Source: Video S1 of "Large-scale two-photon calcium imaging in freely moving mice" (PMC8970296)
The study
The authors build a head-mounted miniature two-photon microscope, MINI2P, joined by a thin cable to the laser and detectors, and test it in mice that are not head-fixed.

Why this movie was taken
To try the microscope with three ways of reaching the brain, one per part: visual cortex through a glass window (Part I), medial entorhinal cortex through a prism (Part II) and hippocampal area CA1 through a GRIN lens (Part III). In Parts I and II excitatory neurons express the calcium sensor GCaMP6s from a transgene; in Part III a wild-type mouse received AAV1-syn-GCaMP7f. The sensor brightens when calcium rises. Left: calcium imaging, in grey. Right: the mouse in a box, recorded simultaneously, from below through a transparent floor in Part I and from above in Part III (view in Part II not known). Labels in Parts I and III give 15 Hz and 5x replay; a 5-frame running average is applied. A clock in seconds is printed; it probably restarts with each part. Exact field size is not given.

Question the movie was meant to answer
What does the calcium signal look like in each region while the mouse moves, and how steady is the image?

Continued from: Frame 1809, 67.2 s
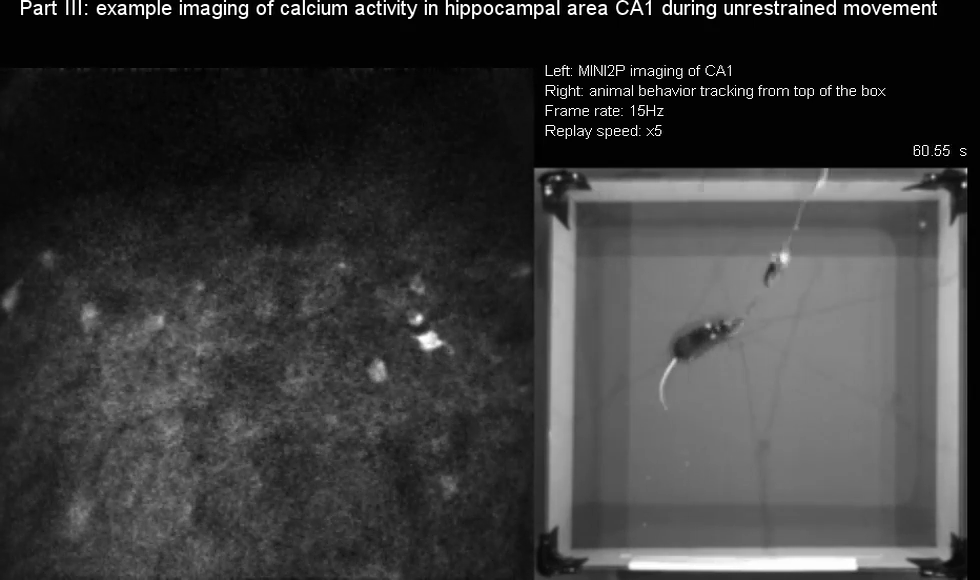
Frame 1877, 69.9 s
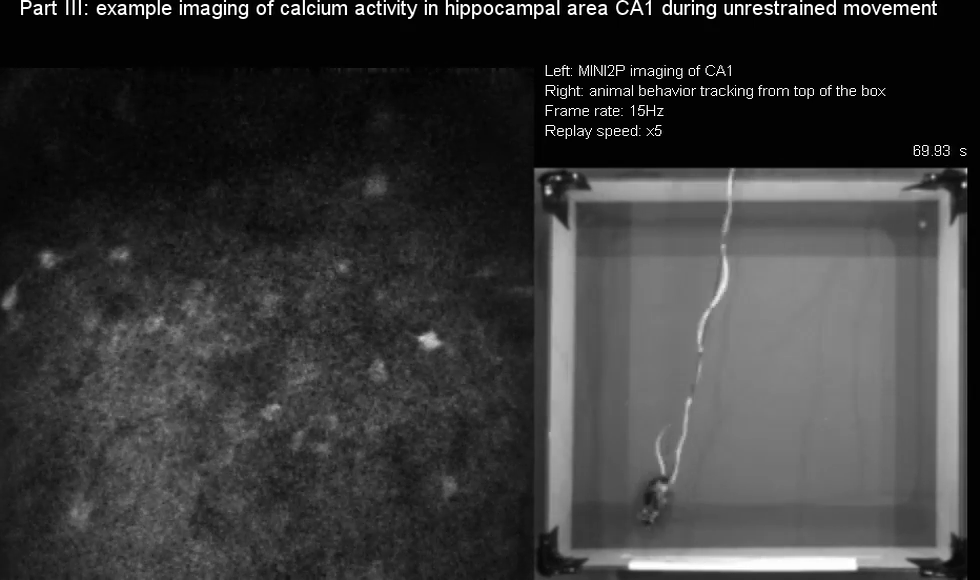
CA1 neurons hand over activity within a second or two as the mouse turns at one wall and crosses toward the opposite one. A cell that was faint at 60.55 s flares at 61 to 63 s and has mostly faded by 63.91 s, as expected once firing drops and GCaMP7f releases calcium. Few cells are bright at 63.91 and 65.03 s, while the mouse stays near the same spot. Once it travels again, one cell flares at 66.71 s and another at 68.39 s, and both have dimmed by 69.93 s. In other work, place cells fire mainly during movement through their fields, so this run fits, but one crossing cannot map any field.

The neuron with four earlier bouts is dim from about 62 s and stays dim while the mouse crosses the same half of the box at 66 to 69 s. If it is a place cell, it also depends on heading or path, or it simply failed on this pass.

The persistently visible cell weakens but never disappears, and its small neighbour fades to nothing by 63 s, so the two signals are at least partly separable. By 68.39 s a cell brightens in the dim side of the field and stays visible, showing that responsive neurons exist there. The cells hold their places through sharp turns, supporting a stable focal plane.

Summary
Neurons that fire admit calcium, which brightens GCaMP and then dims as calcium is cleared. Each region showed sparse activity passing between cells while the mouse moved freely; times are from each part's clock.

In visual cortex, the brightest neuron at 0.21 s had faded by about 4 s and returned at 24 to 26 s. Bouts ran from a second or two to more than ten seconds. Strongly lit cells numbered one to three at 15 to 19 s, about ten at 24 to 25 s and up to fourteen at 51.7 s.

In medial entorhinal cortex (MEC), about ten cells were strongly lit at 3.7 s, almost none from 7 to 15 s, six to eight from 20 to 23 s and six to nine from 62 to 66 s. Thin processes flashed at 60.3 to 60.8 s.

In CA1, a few cells flared at a time. One fired in four bouts (1.75, 19 to 24, 39 to 46 and 56.6 to 60.5 s), all starting in one half of the box. Another stayed visible from 0.07 to 69.93 s, with rises at 25.8 to 29.2, 45.4 to 47.7 and 59.4 to 61 s. Visual drive, spatial coding and arousal could shape these signals, but the movie does not show which did.

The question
Mostly answered. The character of the signal is clear: separate cell bodies, sometimes with processes, brighten and fade over a diffuse glow in all three regions. Averaged over time, part of the CA1 glow resolves into many closely packed, dim cell bodies.

The image is steady as shown. The tissue shifts by a median of about 0.2 pixel and never more than 1.1 pixels in a field about 530 pixels wide, less than a tenth of a cell width, through runs and turns. MEC vessel sharpness stays within a few per cent, apart from slight softening at 69.79 s. MEC brightness falls by about a fifth to a quarter over the first 14 s in vessels and tissue alike, probably bleaching or a light change. However, the file may already be motion corrected, running averaging can hide fast shake, and different sensors and optics prevent a fair comparison of regions.

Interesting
First, ten to fourteen visual cortex neurons are bright together from 50 to 53 s. For strongly lit cells, swings in number are no larger than when each cell's trace is shifted at random, so chance overlap is enough; dimmer cells fluctuate together slightly more than chance. A shared drive is possible but weakly supported. Test: record longer, with gaze, pupil size and running speed.

Second, one MEC neuron fires at 40, 56 and 62 to 65 s near the same corner, yet is dark there at 12 to 16 and 38 to 39 s. Simple tuning to that corner is therefore unlikely; heading or speed may matter. Confidence is low. Test: map many visits, separating position, heading and speed.

Third, the CA1 neuron with four bouts is lit in about 45% of samples with the mouse in one half of the box and 9% in the other. Location predicts its signal better than under any time shift tried, but 42 cells were compared, and it stayed dark on a pass at 66 to 69 s. A broad place field is my best guess, with moderate confidence. The constantly visible cell is different: high sensor expression or sustained firing, perhaps in an interneuron, could set its baseline. Test: longer sessions with many passes in each direction, plus an interneuron label and a calcium-independent marker.

